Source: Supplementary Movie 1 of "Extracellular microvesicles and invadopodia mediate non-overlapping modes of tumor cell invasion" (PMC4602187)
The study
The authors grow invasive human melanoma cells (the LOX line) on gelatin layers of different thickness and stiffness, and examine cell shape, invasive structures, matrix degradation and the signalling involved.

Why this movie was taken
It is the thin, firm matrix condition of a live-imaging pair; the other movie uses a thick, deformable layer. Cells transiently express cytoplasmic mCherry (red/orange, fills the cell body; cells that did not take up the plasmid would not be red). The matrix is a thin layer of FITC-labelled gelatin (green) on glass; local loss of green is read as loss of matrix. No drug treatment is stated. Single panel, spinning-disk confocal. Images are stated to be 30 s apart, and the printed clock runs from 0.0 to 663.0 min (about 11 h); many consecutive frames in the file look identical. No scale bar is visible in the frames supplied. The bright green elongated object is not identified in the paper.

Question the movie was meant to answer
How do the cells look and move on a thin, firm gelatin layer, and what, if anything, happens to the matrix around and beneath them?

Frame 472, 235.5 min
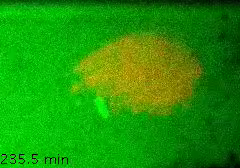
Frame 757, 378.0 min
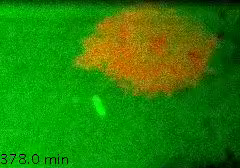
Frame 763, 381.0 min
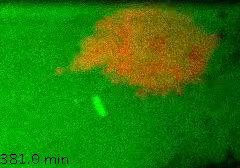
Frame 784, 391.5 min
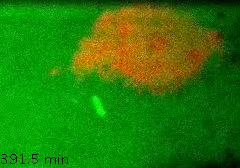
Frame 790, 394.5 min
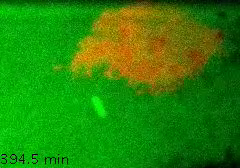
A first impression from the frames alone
Deep holes form a spaced chain, in order along the cell's path, continuing from the older dark spots. Shown: in the final frames the rear, central and third holes lie almost in a straight row. By eye they are about one and a half rod lengths apart and of similar size. They deepened in order: the rear first (already dim at 235.5 min), then the central (clear by 378 min), then the third (deep only near the end). The lower pre-existing spot lies near the rear end of the row, at a similar interval and of similar size. Inference: the cell may digest at discrete, spaced stations rather than at random points under its body, and the older spots may be earlier stations made by this cell or another. Known: invadopodia digest focally, but regular spacing along a path is not part of the usual description. Three new holes in one cell could line up by chance.

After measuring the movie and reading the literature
Three matrix holes line up, perhaps by chance
In one melanoma cell, the three deepest of 16 new holes in the gelatin beneath it lie in an even row and deepened from rear to front, but the older hole is off the row, the three were digested with long overlaps under the same cell, and one row in one cell cannot show that cells digest at regular stations.

This is one row of three holes in one cell. Whether other cells do the same, and what made the holes, cannot be tested with these movies: the other movie is on thick gelatin and no invadopodium marker was imaged.

The holes are real. With the gelatin channel aligned on the bright rod and compared with its surroundings, the three sites start at 0.99-1.01 and end near half of the local signal, while free gelatin stays flat. They lie almost straight (2.6 px off) with gaps of 35 and 41 px, about 8.5 and 9.6 um. They deepened rear first, central next, third last at every threshold, and half of each loss came at 335, 401 and 468 min.

The wider reading fails in several places. The older lower spot is 26 px off the line, so the row does not continue from it. A right-edge spot fits better but was out of view until 267 min. Thirteen other new pits lie around the row, and the spacing of all 16 is what random placement gives. The holes were not separate stops: all three sites lay under the cell together for 210 min, in which each lost 42-63% of its total, and the cell body did not travel along the row. The central hole's deepest point also shifted.

Order needs no special rule. The cell came from the right, half-loss time follows first coverage over all 16 pits (rho 0.79), and about half of well-spread triples show the same order. Against this simple account, the link is weaker at 6% onset (rho 0.48, p=0.06), and one pit dimmed slightly before its measured coverage.

The row's evenness is the one odd feature. For three pits fixed beforehand it would be rare (under 1%), but if any three of four to six prominent pits could have been noticed, chance gives such a row in 3-13% of cases. The paper's own arrows mark four pits, and the fourth is off the row.

The paper already reports puncta left in the wake, and its fixed cells on thin gelatin show irregular clusters or scattered loss. Slower migration during digestion is known in melanoma. What is left as new is the timing and spacing of three holes, untested beyond this cell. Mapping pits in many thin-gelatin tracks with an invadopodium marker would decide.

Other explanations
1. Spaced digestion stations along the path (about 10%). For: straight, even row; staggered half-loss and peak times; similar lags from coverage to 6% loss (138, 134, 122 min). Against: the cell body did not run along the row (centroid -12,-23 px from 180 to 360 min and +9,-26 from 225 to 405; row axis 19 degrees, mainly leftward; -40,-40 over 178-502 min); losses overlap; other pits fill the gaps; old spot off line. The cell is partly out of frame early and late, which biases the centroid.
2. One digestion zone fixed in the cell and moved with it (about 5%). For: rear and central sites lie at +30,-20 and +34,-26 px from the centroid at 6% onset. Against: the third is at -27,-26; holes active together.
3. Cell shadow, focus or gelatin pulled aside (about 3%). Against: free gelatin flat; the holes persist after the cell leaves (rear about 435 min, central about 538) with no bright rims seen. Caution: 26% of the rear hole's loss falls outside masked coverage, perhaps a thin or faint cell edge, not resolved. The third was uncovered only at 652 min, so its persistence is little tested.
4. Hidden weak spots in the gelatin (about 2%). Local contrast was 0.99-1.01 beforehand; weakness without dimming cannot be excluded.

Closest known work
PMC4602187 (source, opened): the same holes, arrowed as forming puncta. Left over: order, timing and spacing of three of them.
PMC10006204 (opened, Fig. 7 passage read) is the nearest outside paper: live A375 melanoma on fluorescent gelatin move more slowly while invadopodia are active (0.232 to 0.180 um/min, then 0.222). Same: digestion and migration tracked together over hours. Differs: no row or spacing of holes in the passages read.
PMC4103095 (opened, passages): bleach-corrected, registered live tracking of invadopodia and matrix loss; method only, no row seen.
PMC4377574 (opened, passages): invadopodia lie under and indent the nucleus in melanoma; a possible fixed position in the cell, no trail seen.
PMC5765046 (not opened, abstract only): podosome rosettes split by fission; a lead at most.

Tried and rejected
My first draft said the three holes lost signal fastest at nearly the same time (393, 412, 408 min). That used absolute rates, inflated by a brightness shift. With local ratios the peaks are 393, 426 and 574 min, so that claim is withdrawn; overlap remains, simultaneity does not.
Drift and bleaching as causes: rejected. Chain through the lower old spot: deviation rises to 21 px, rejected. Chain through the right-edge spot: gaps 40/35/40 px, but its early trace was edge-filled pixels and it has no data before 267 min. Lattice of all pits: not supported. Bent-line fits keep the order with other times (138/258/306 min). Seven literature searches found no evenly spaced ordered holes, which does not prove absence.

